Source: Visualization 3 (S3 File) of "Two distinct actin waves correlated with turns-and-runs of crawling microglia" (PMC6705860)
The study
The authors film primary microglia from newborn (postnatal day 1-2) Sprague Dawley rat cortex, plated sparsely on poly-D-lysine-coated coverslips so that they crawl freely. They use label-free phase imaging and other microscopy to study how surface and actin dynamics relate to the way the cells move.

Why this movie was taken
It gives a three-dimensional, label-free view of one living, untreated microglia, to look at its peripheral ruffles (thin membrane protrusions). No dye or fluorescent marker is used. It is an isosurface rendering of a refractive index tomogram from optical diffraction tomography; colour shows refractive index, from 1.33 (blue) to 1.345 (red). Each tomogram is built from 200 illumination angles taken over 1.33 s. Single panel, 30 frames, printed clock 0 to 38.57 s (about 1.33 s per frame). The matching figure is viewed at azimuth -137° and elevation 84°. The bar is unlabelled in the movie; the matching figure's bar is 20 µm, so the same value here is likely but not certain.

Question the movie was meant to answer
Where on the cell are ruffles seen, and how do they change over time?

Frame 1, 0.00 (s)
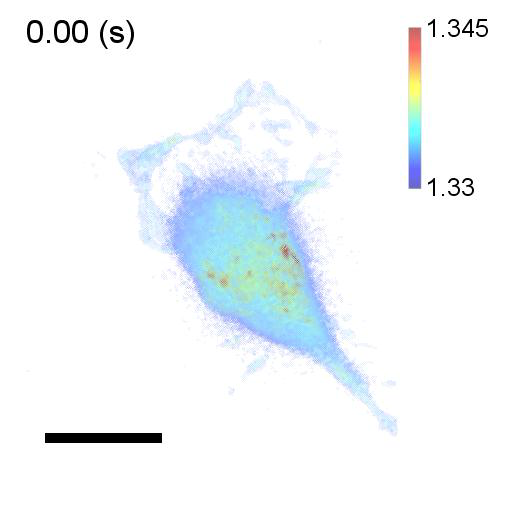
This isolated microglia, an immune cell of the brain, is polarised: it spreads a broad, thin sheet from one end of its body and draws out into a narrow tail at the other. In crawling cells generally, actin polymerising under the membrane, largely through Arp2/3-branched networks, pushes such a sheet forward. Myosin II contraction and release of adhesions bring up the rear. Where the edge lifts off the substrate instead of sticking, it folds up as a ruffle, which can sweep backward and sometimes closes to take up fluid.

Refractive index here reports mainly local dry mass, so no label is needed. The thick body is the densest part, and its scattered high-index granules are probably lipid droplets or lysosomes, though index alone cannot identify them. Around the broad end, an irregular raised rim with angular corners stands well away from the body, consistent with ruffles on the sheet's margin. The near-empty zone inside it is probably lamella too thin to render, not a hole. A few faint slips also lie beside the body and tail.

The cell therefore starts with its ruffles concentrated at the presumed front. One frame shows neither ruffle motion nor travel; the next 38 s test whether these folds persist, move or re-form.

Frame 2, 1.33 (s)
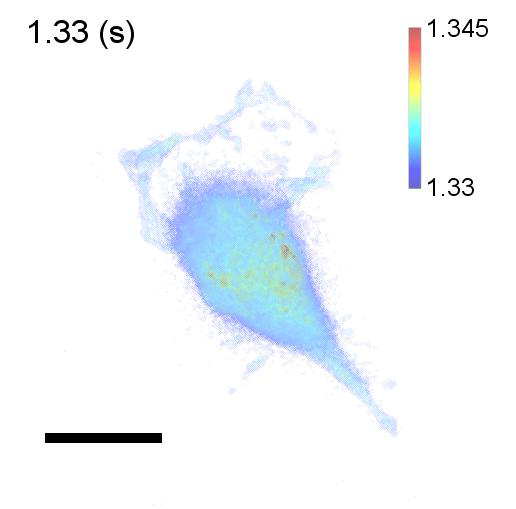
The microglia holds its shape over this one tomogram interval: the ruffled rim keeps its corners and stays joined to the body at its sides, and the tail tip stays put. That fits how fast actin-driven edges work. In other crawling cells, ruffles typically move a few micrometres per minute, so 1.3 s allows only about 0.1 µm, close to the limit of what can be seen here. The folds therefore last longer than one tomogram.

Faint patches of the thin sheet inside the rim do change outline, and a few more appear nearer the body. This could be the dorsal membrane undulating, but such thin material sits near the rendering threshold, so it is not yet evidence of a new ruffle.

The body and its granules all read slightly lower in refractive index while the main granules keep their positions. A cell cannot plausibly shed dry mass that uniformly in a second, so a reconstruction baseline shift is likelier.

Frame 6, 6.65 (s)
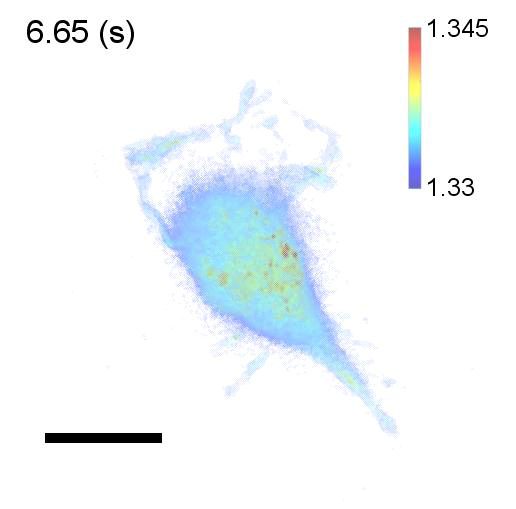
The microglia is remodelling its ruffles while its body and tail tip stay in place. On one flank of the broad end, a wide ribbon of membrane narrows progressively into a thin, sharp strand against the body. Near its base, the outer margin shifts inward by roughly 2-3 µm in about 5 s, if the bar is 20 µm. That is too fast for typical actin assembly or rearward flow alone, so the free sheet is probably folding or tilting upright until it is seen nearly edge-on; sinking below the rendering threshold could add to the narrowing.

The neighbouring front fold straightens into a denser bar and loses its visible link to the apex, where two prongs give way to one main finger-like fold. My earlier speed estimate suits edge growth, not the swaying of unattached membrane.

Body index dips, then recovers with the main granules still in place, which supports a baseline fluctuation. No net crawling is visible.

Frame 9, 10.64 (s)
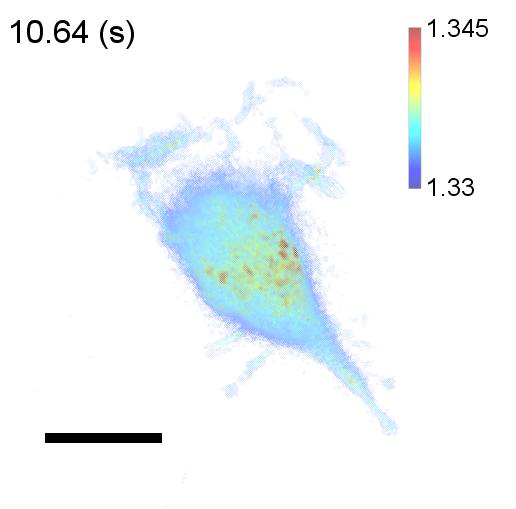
The microglia reopens the flank ruffle it had just narrowed. The sharp strand persists for about another second, then relaxes into a broad, diffuse ribbon still joined to the body. This quick reversal strengthens the earlier idea that a compliant sheet is folding and unfolding, with no need to destroy and rebuild it. At the adjoining corner, faint membrane spreads outward by roughly 3-5 µm, if the bar is 20 µm, mostly within one or two tomograms. Actin assembly alone rarely extends an edge that fast, so this is probably unfurling, or thin membrane rising above the rendering threshold.

Across the front, the opposite flank's fold opens into a longer flap, and a faint arc appears beside the apical finger, which persists. The ruffles thus change shape separately around the broad end, probably driven by local actin and membrane tension plus passive bending.

The body and tail tip hold their place, so ruffling is not yet coupled to visible travel. The body index rises again, as its baseline fluctuates.

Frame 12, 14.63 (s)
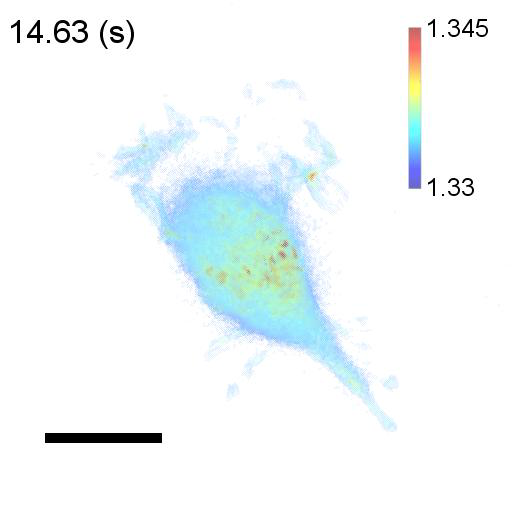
The microglia keeps remodelling its ruffles region by region: one fold spreads, another disappears from the rendering, and a third condenses. The dense front bar loosens over about 4 s into a wider, frayed sheet with pointed projections, and its high-index specks mostly fade. Its membrane is probably unfolding, spreading the same material over a larger area. The apical finger shrinks over successive tomograms to a faint remnant, so it has retracted, folded down or thinned below the threshold, while the arc beside it remains.

On the opposite flank, two specks merge into one compact high-index spot where several folds meet, sliding about 1.5 µm closer to the body if the bar is 20 µm. The spot gains index at every step although the body reads alike at the start and end, so local dry mass really rises. Overlapping membrane and packed actin probably concentrate it there. A fluid-filled macropinosome is less likely, since its lumen should read low, but a small dense organelle remains possible.

The body and tail tip move far less, so these ruffles turn over within seconds with little crawling.

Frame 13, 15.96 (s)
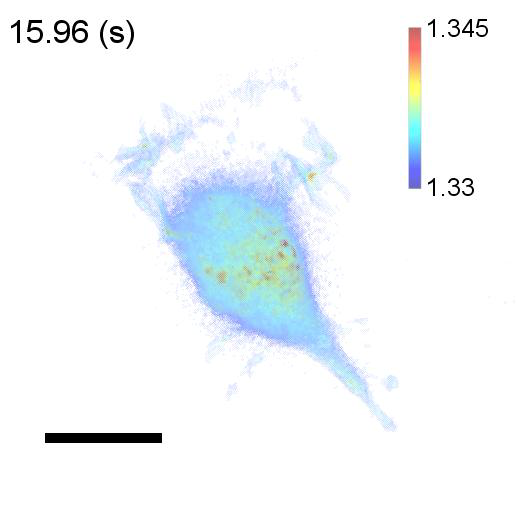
The microglia's ruffled margin gains a faint, low-index band across the broad end, joining the frayed front sheet to the apical arc through the place where the finger-like fold had faded. A thin margin folded down there could look like this. However, the band appears within a single tomogram and runs on past the arc into diffuse speckle beyond the apex, away from any cell edge, while the body interior reads lower. It is therefore probably at least partly reconstruction noise, and it does not settle whether the finger retracted, folded down or thinned below the threshold.

The front sheet looks patchier, though this too may be a threshold effect. On the opposite flank, the compact spot stays where the folds meet, so that dense junction outlasts a single tomogram while the flap below it grows fainter.

The body, main granules and tail tip stay in place, with no sign of crawling.

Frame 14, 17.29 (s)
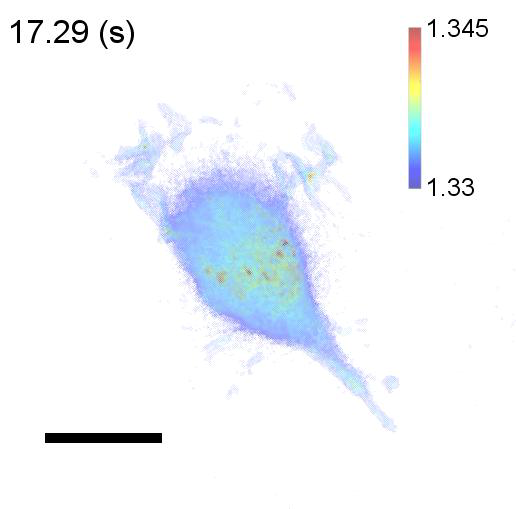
The microglia's thicker ruffles hold their form over this interval, while the faint band between the front sheet and the apical arc is gone. Only a few slips remain, much as they lay before the band appeared. A real edge would hardly disassemble in 1.3 s, so the band was probably mostly noise; any thin margin linking these slips stays below the rendering threshold.

The front sheet now reads as two flaps with a gap between them, probably because the thin membrane linking them no longer renders. On the opposite flank, the compact spot stays at the junction of the folds, slightly weaker. The body interior also reads lower while its main granules keep their places, so the spot's weakening need not mean lost material.

The tail tip stays put, and the cell has not visibly advanced.

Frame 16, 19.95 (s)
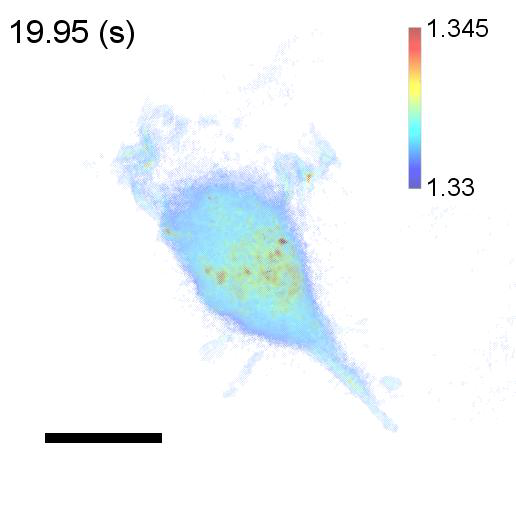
The microglia refolds its ruffles on both sides of the broad end. At the front corner, the gap between the two flaps fills over successive tomograms until they form one curled, hook-shaped sheet. This supports the earlier idea that thin membrane still linked them, though brief unfolding could also have bridged the gap. A high-index speck fades there as another appears about 3 µm nearer the body, if the bar is 20 µm. Because both show faintly in between, the overlap of folds probably shifted, rather than one granule travelling. Where that corner's membrane meets the body margin, a faint streak also gathers into a small dense spot.

On the opposite flank, the narrow fold beside the body rounds into a broader flap, while the compact spot holds at its junction for several seconds.

Behind the broad end, separate slips beside the body rejoin into a thin strand much like the one seen around 10 s. It is probably one lasting retraction fibre or small fold that drops in and out of the rendering, not new growth.

The diffuse haze beyond the apex is not convincing protrusion, since similar speckle appears far from the cell as body index rises again. The body and tail tip stay put.

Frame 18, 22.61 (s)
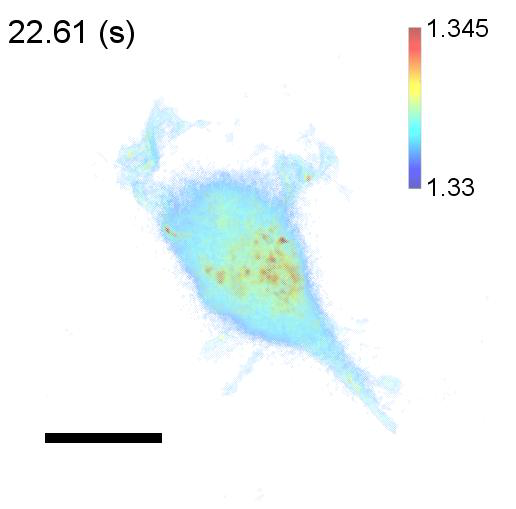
The microglia is tightening its front-corner ruffle from a loose hook into an angular fold. Over two successive tomograms the inner side sharpens into a straight, denser ridge about 5 µm long, if the bar is 20 µm, and the rounded top draws into a point shifted about 2 µm toward the apex. The sheet is probably tilting upright or creasing, so more membrane and actin lie along the ridge. The ridge was already forming while body index was low, so the later baseline rise cannot fully explain it.

At the base of this corner, the small dense spot on the body margin grows strong, with a short streak trailing into the body. Packed actin at a hinge, overlapping membrane or an organelle could each read so high. On the opposite flank the compact spot keeps its place but shrinks even as body index rises, so the folds there may be overlapping less. The haze beyond the apex vanishes, supporting its dismissal as noise.

Beside the tail, a previously separate faint slip now appears joined to the shaft, possibly a side process whose thin neck has become renderable. The body and tail tip barely move.

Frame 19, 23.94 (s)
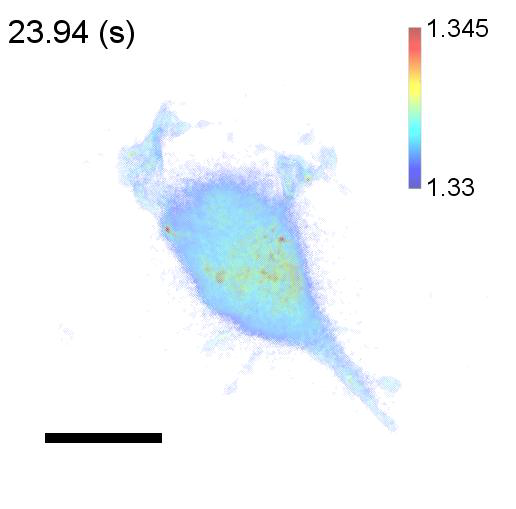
The microglia keeps swinging its front-corner ruffle as a connected fold. The straight inner ridge and the pointed top both shift about 1 µm toward the apex in one tomogram, if the bar is 20 µm, while the outer margin moves much less. The fold therefore broadens, and its dense ridge gives way to a more even sheet. Tilting or partial unfolding explains this better than actin growth, which would rarely be so fast. Body index drops at the same time, so the paler ridge alone would prove little, but the displaced edge is a change in shape.

On the opposite flank, the flap beside the body takes on crisper, wedge-like borders, probably creases where membrane stands more upright. The compact spot holds its place, though weaker.

The slip beside the tail again looks separate, so its apparent junction last time was too brief to establish a side process. The main granules, body outline and tail tip show no clear advance.

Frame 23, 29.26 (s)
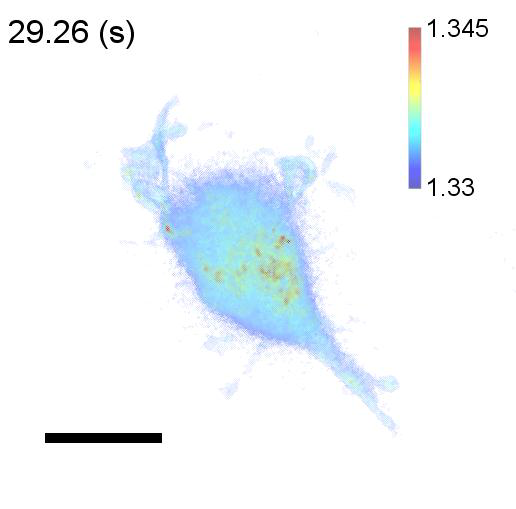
The microglia is folding its front-corner ruffle into a tall, narrow crest. The inner margin first extends down toward the body as a faint band, then in the last tomogram sharpens into a dense strand running from the body's edge to a slender tip. That tip has reached about 2 µm farther out, if the bar is 20 µm. Free membrane probably stood upright or rolled along this line, concentrating dry mass. The outer sheet remains, so the ruffle was reshaped, not withdrawn. The dense spot at the crest's base stays strong, and just behind it a faint straight slip begins to stand out from the body margin.

On the opposite flank, the wedge-like flap rounds into a loop with a paler centre, probably a curled sheet or open cup. Nothing shows it closing to take up fluid. The compact spot fades and is gone as the outer fold separates, favouring overlapping membrane over an organelle.

The slip beside the tail stays joined throughout, reviving the side-process idea. Slow movement of the body also now adds up: since the start, granules near the crest's flank have drifted about 1.5 µm toward the broad end and the rear taper has drawn in similarly, while the tail tip stays out.

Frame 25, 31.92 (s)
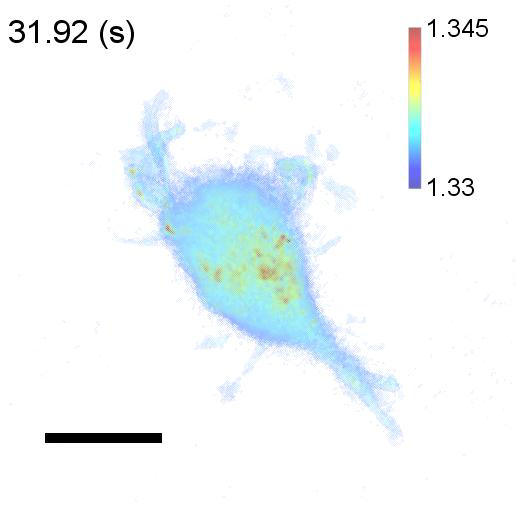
The microglia is loosening the narrow crest it had just raised at the front corner. The upper strand first swings about 1 µm away from the apex, if the bar is 20 µm, then broadens into a paler ribbon, while its lower part stays anchored as a dense line running to the body. Free membrane is probably leaning over or unrolling from its upper end. The side prong now forms a clear branch of the crest, so two folds probably meet there. Body index dips and then rises, so the baseline may widen the ribbon, but the swing began during the dip.

Behind the crest's base, the new slip first links to the body as a straight line, then starts to bend at its free end into a faint arc. On the opposite flank, another thin slip lengthens from about 2 to 5 µm, much of it during the dip. Both are probably low folds of margin tilting into view. The loop's pale centre partly fills in the last tomogram; cup closure is not shown.

The slip beside the tail stays joined, supporting a side process. Fine wisps show at the tail tip even during the dip, and the tip then reaches nearly 1 µm farther out, so it may be spreading or extending rather than retracting.

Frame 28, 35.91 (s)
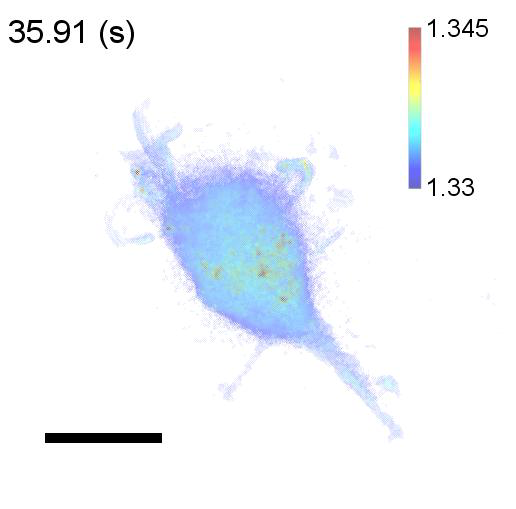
The microglia is opening its front-corner crest into a fork while curling ruffles on both flanks. The upper strand leans a further 2-3 µm or so from the apex, if the bar is 20 µm, mostly early in the interval, while the side prong stays put. The dense line below loosens into a broad band, so free membrane is probably unrolling along the whole fold.

Beside that corner, the curved slip strengthens into an open arc several micrometres across, and a gap opens between its base and the body. Just afterwards, the dense spot on the neighbouring body margin almost vanishes. An equally low baseline had not hidden it at 30.59 s, so this is a real change, perhaps a hinge of packed actin or membrane letting go. On the opposite flank, the loop opens into a hook whose outer edge gains index even as body index drops, so membrane is probably stacking there. Neither shape shows cup closure.

The tail's side process starts to lose its neck while body index is still high, so the baseline is not the whole cause. The tail tip stays about 1 µm farther out than at 29 s even when index is low, and the rear of the body draws in further, so the tail is probably being stretched between a creeping body and an anchored tip.

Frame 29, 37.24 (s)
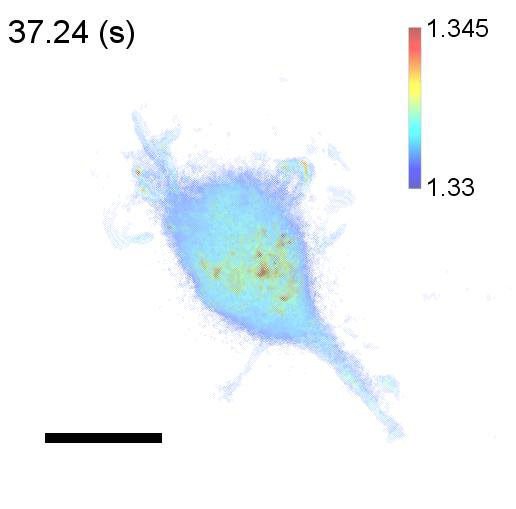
The microglia keeps its ruffles folded in nearly the same places over this tomogram, with most of the change at their thin ends. The upper arm of the front-corner fork loses the faint curved tip it had, about 2 µm if the bar is 20 µm, leaving a straighter, blunt strand; the side prong and shared base stay put. Because body index rises at the same time, a baseline drop does not explain the loss. The tip probably tilted or thinned below the threshold, since actin disassembly would rarely be so fast.

On the opposite flank, the hook keeps its shape and its outer edge sharpens into a high-index streak. That edge was already gaining index during the earlier dip, so stacked membrane remains likely, though the baseline now adds to it. Farther out, a separate scrap of membrane draws out into a slim streak. The arc beside the front corner persists and fills in slightly along its upper limb.

The tail's side process does not regain its neck despite the higher baseline, so that link has really thinned. The tail tip stays at its farther-out position, and the body shows no clear step in this one interval.

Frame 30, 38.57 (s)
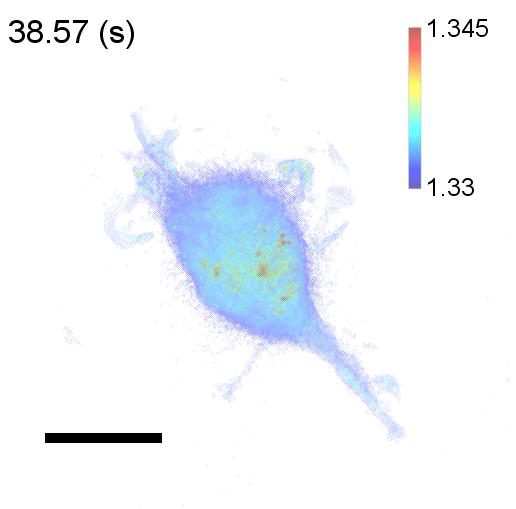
The microglia ends the movie with its ruffles in place and little reshaping in this last tomogram. The front-corner fork and its side prong persist, and the arc beside them fills in further even as body index falls, so the arc is a real fold, not a threshold flicker. On the opposite flank, the hook keeps its outline but its outer streak fades while the spot at its inner end stays distinct. The baseline drop explains part of this; slight refolding along the arch is also possible.

Over 38 s, the ruffles sit mainly around the broad end and its flanks, where they fold, lean and reopen within seconds. The dense body meanwhile creeps about 1.5-2 µm toward the broad end, if the bar is 20 µm: its front edge, rear taper and several granules all shift that way, while the tail tip stays anchored and reaches about 1 µm farther back. Rear contraction probably pulls the body forward along a stretched tail. In one culture study, microglial bodies averaged 0.1-0.35 µm/min and peaked at 0.66 µm/min at 30-min sampling [PMC3853476], so this is probably a brief surge. The free membrane still moves far faster than the cell, and one movie cannot show whether ruffling steers or drives the body.

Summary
This polarised microglia carries thin, mobile membrane folds around its broad, presumed leading end, while its dense, granule-rich body creeps slowly toward that end and its narrow tail stays anchored. In crawling cells generally, branched actin networks extend such sheets, and poorly attached edges lift into ruffles [PMC11507850].

At 0.00 s an angular raised rim spans the broad end. By 6.65 s a flank ribbon narrows into a strand, then reopens by 10.64 s. By 14.63 s the front fold has spread and the apical finger has faded. The front corner then forms a hook (19.95 s), an angular fold (22.61 s), a tall crest (29.26 s) and a fork (35.91 s) that lasts to 38.57 s, with a new arc beside it from 31.92 s. Meanwhile the opposite flank's flap becomes a loop and then a hook.

Edges shift by micrometres within seconds, if the bar is 20 µm. That probably means free membrane folding and tilting, with actin assembly and thresholding contributing. The body's front edge, rear taper and several granules move only about 1.5-2 µm in 38 s, while the tail tip ends about 1 µm farther back.

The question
The movie answers this partly. Ruffles lie mainly on the margin of the broad end and its flanks, standing away from the body (0.00 s). They change separately within seconds, by narrowing, reopening, leaning and curling (6.65–10.64, 19.95–31.92 and 35.91 s). By 38.57 s they are mostly gathered at the two front corners, with little left at the apex. Fainter slips beside the body and tail are less certain as ruffles.

Very thin membrane drops in and out of the rendering as baseline index fluctuates, and one-tomogram haze can mimic a margin (15.96 s), so birth and loss of individual ruffles are unclear. With one near-vertical view and 38 s, ruffle height and any causal link to the body's slow advance remain unresolved.

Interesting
1. The apical rim thins away while the corner folds persist. Its rendered signal falls gradually to under a tenth of its starting level by 38.57 s, and similarly in tomograms with matching body index, so baseline alone is a poor explanation. Protrusion may be splitting into competing domains, or the apex may have flattened. Confidence is high for the change, low for its cause. Test with a live actin reporter, side views and longer filming.

2. A compact high-index spot sits on the body margin at the front-corner fold's base. Only a faint streak at 14.63 s, it gathers by 19.95 s, stays through 34.58 s, then almost vanishes by 35.91 s, just after the neighbouring arc loses its visible link to the body. An equally low baseline at 30.59 s did not hide it. It could be packed actin at a hinge, overlapping membrane or an organelle. Confidence is high that it persists and is lost, low on identity. Test with actin and lysosome or lipid dyes alongside tomography.

3. The body advances while the tail tip does not follow, so the tail lengthens. A contracting rear pulling against an anchored tip would do this, but uneven thickening of the body could contribute. Confidence is moderate to high for the shift, low for its cause. Test with myosin II and adhesion markers and minutes of filming.

